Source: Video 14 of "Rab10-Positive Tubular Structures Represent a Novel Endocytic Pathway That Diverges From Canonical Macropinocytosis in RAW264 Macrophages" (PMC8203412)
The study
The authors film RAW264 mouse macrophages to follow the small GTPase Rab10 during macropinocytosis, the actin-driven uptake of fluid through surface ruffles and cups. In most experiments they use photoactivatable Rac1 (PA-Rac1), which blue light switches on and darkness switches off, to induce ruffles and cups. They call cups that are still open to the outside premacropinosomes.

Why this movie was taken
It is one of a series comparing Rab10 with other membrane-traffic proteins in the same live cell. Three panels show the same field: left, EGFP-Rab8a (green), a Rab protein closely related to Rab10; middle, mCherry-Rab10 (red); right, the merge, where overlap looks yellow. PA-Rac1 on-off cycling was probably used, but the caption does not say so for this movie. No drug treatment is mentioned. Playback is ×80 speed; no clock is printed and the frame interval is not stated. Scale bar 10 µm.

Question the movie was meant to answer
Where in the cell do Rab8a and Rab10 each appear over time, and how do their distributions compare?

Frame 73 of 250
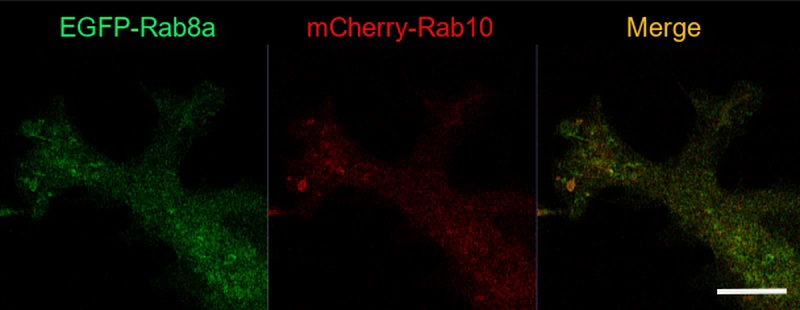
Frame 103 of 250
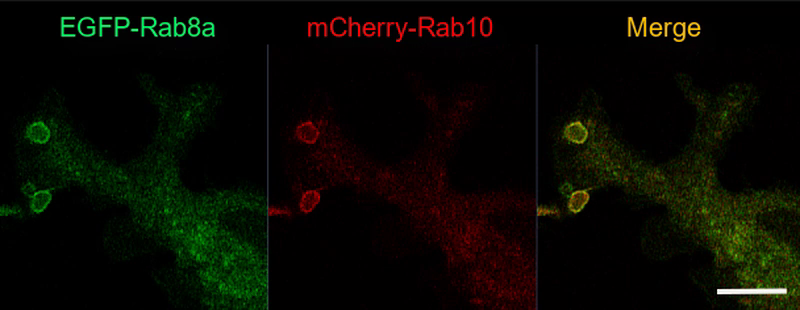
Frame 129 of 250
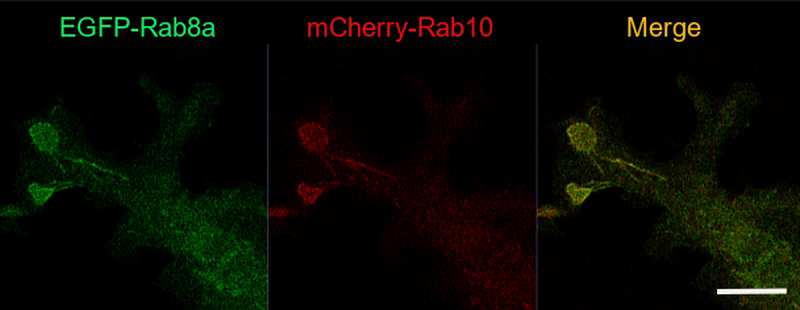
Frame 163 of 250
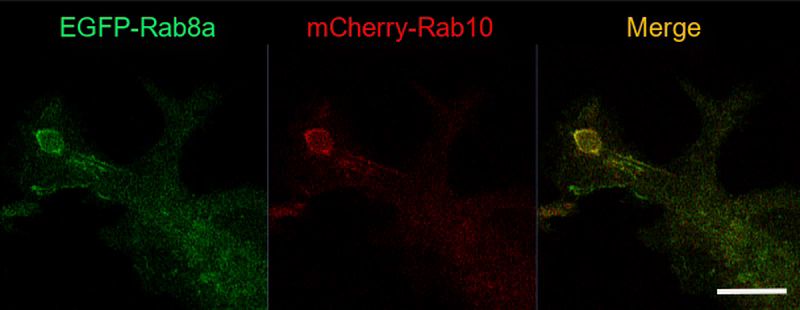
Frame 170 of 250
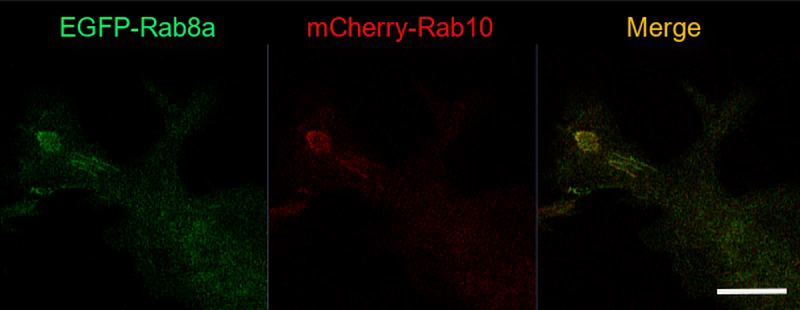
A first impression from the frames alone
Long, nearly straight, branching tubules carry Rab10 as well as Rab8a. Seen: within a few recorded images, nearly straight strands up to about 9 µm long extend toward the cell body with both Rabs on them. Rab10 is visible as soon as Rab8a, unlike on new rims, where it lags. The upper compartment keeps enlarging meanwhile. Inference: the tubules form from already mature, Rab10-coated membrane pulled along microtubules, or are a pre-existing recycling network feeding the cup. Growth of the cup during tubulation leaves the direction of membrane flow open.

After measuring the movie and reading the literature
Tubules from forming drinking-cups carry Rab8a and Rab10
In one filmed macrophage, two thin membrane tubes about 10 µm long grew from beside cup-like compartments at the cell's edge toward the cell body carrying both Rab8a and Rab10, which the source paper already reports and shows in a figure of this same cell.

When a macrophage makes fluid-drinking cups, some do not close into a vacuole but are drawn out into tubes. The first reader saw such tubes at frames 114-136, carrying Rab8a and Rab10, and wondered whether they leave the cup or feed it. What decides that, photobleaching or photoconversion, cannot be done on this movie, so flow of membrane stays untested.

The tubes are real: in one cell, 2 of 2 long tubules carry both Rabs. The upper is 9.9 µm long, nearly straight and branched. It is at background at frame 112, appears in both channels at 116 and reaches contrasts of 30 and 28 at 123, against 2-3 on control lines. Both tubules fill in from the compartment toward the cell body. The upper compartment enlarges from about 12 to 16-17 µm2 in section over the same frames, then shrinks.

Several measurements cut the other way. Rab10 is as strong as Rab8a from early on in only 1 of 2 tubules: the lower one has a red/green ratio of 0.23-0.37 at 116-123, beside a rim at 0.9-1.1. It runs along the cell edge, which may disturb that figure. Rab10 lag on new rims is suggested twice and absent in the upper compartment. The upper tubule's base is at background at 138, and its far segment at 123 does not exceed values seen on that path in much earlier frames.

The best explanation is the authors' own: coated cup membrane drawn along microtubules. Rab10 tubes appear in 3 of 3 untreated movies opened; Video 2 shows them joined to rims and Video 5 with microtubules, while sampled frames of the one nocodazole movie lack long straight ones. The paper adds dye labelling from outside within 20 seconds. In this movie the microtubule mechanism is inferred.

The paper says that Rab8a colocalizes with Rab10 on cups and tubules, and Figure 7F shows this very cell with both tubules. It cites earlier work on Rab8a macropinosome tubules, which I could not open. The finding is already in the source paper.

What remains is small: the Rab10-to-Rab8a ratio differs between two tubules and is high in one shrinking vacuole. An apparent early loss of Rab10 from the upper tubule is not secure, because the ratio recovers at 157-161. This is one cell with overexpressed tags; swapped tags and more cells would be needed.

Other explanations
1. Pre-existing recycling network feeding the cup, about 10%. For: compartment growth during tubulation; the upper path held bright signal in some earlier frames (null maxima). Against: background at 112, then outward filling in 2 of 2 tubules; the paper finds these tubules distinct from Rab4, Rab11 and SNX1 compartments.
2. A tubule already there drifting into focus, about 7%. For: single optical section, faint base at 127-138. Against: ordered filling over three images in both channels.
3. Bleed-through or display artefact, under 2%. Against: R/G ranges from 0.23 (lower tubule) to 1.6-2 (remnant, 71-90); repeated frames are playback only.
4. Cell-edge fold or retraction fibre, lower tubule only, about 15%. For: it follows the concave edge and has an edge baseline. Against: it rises far above that baseline and ends on the compartment. If true, the contrast between the two tubules loses its meaning.

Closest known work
Nearest opened: PMC8203412 (source): same cell, same finding. Left as new: only the timing and R/G measurements.
PMC9081326 (opened, Rab10 passages): review of Rab10-KIF13A/B-MICAL-L1 recycling tubules; same proteins, but recycling tubules not derived from cups.
PMC9630563 (opened, Rab passages): review listing Rab8a and Rab10 on maturing macropinosomes.
PMC6304745 (Wall 2019; tried, not openable): per the source's discussion, Rab8a on macropinosomes and their tubules in LPS-stimulated RAW264.7 cells, possibly the same tubules.
PMC7560233 (Liu 2020, LRRK2/Rab10; tried, not openable).
PMC8113518 (listing only): Rab8A-driven tubular endosomes.

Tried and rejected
Rab10 lag on all new rims: rejected as general (upper compartment R/G 0.8-0.9). Box timing of the new lobe at 97-101: rejected, too near cytoplasm nulls. Onset lag of Rab10 on the lower tubule: not claimed, both channels rise at 108; only the later ratio is low. Rab10 leaving the upper tubule first: not established (ratio recovers at 157-161, intervals overlap). Red bleaching as cause of ratio changes: not supported, cytoplasmic R/G about 0.70-0.72 at 123-183. Automatic area before frame 97: discarded, segmentation jumped. Exact clock: not recoverable.

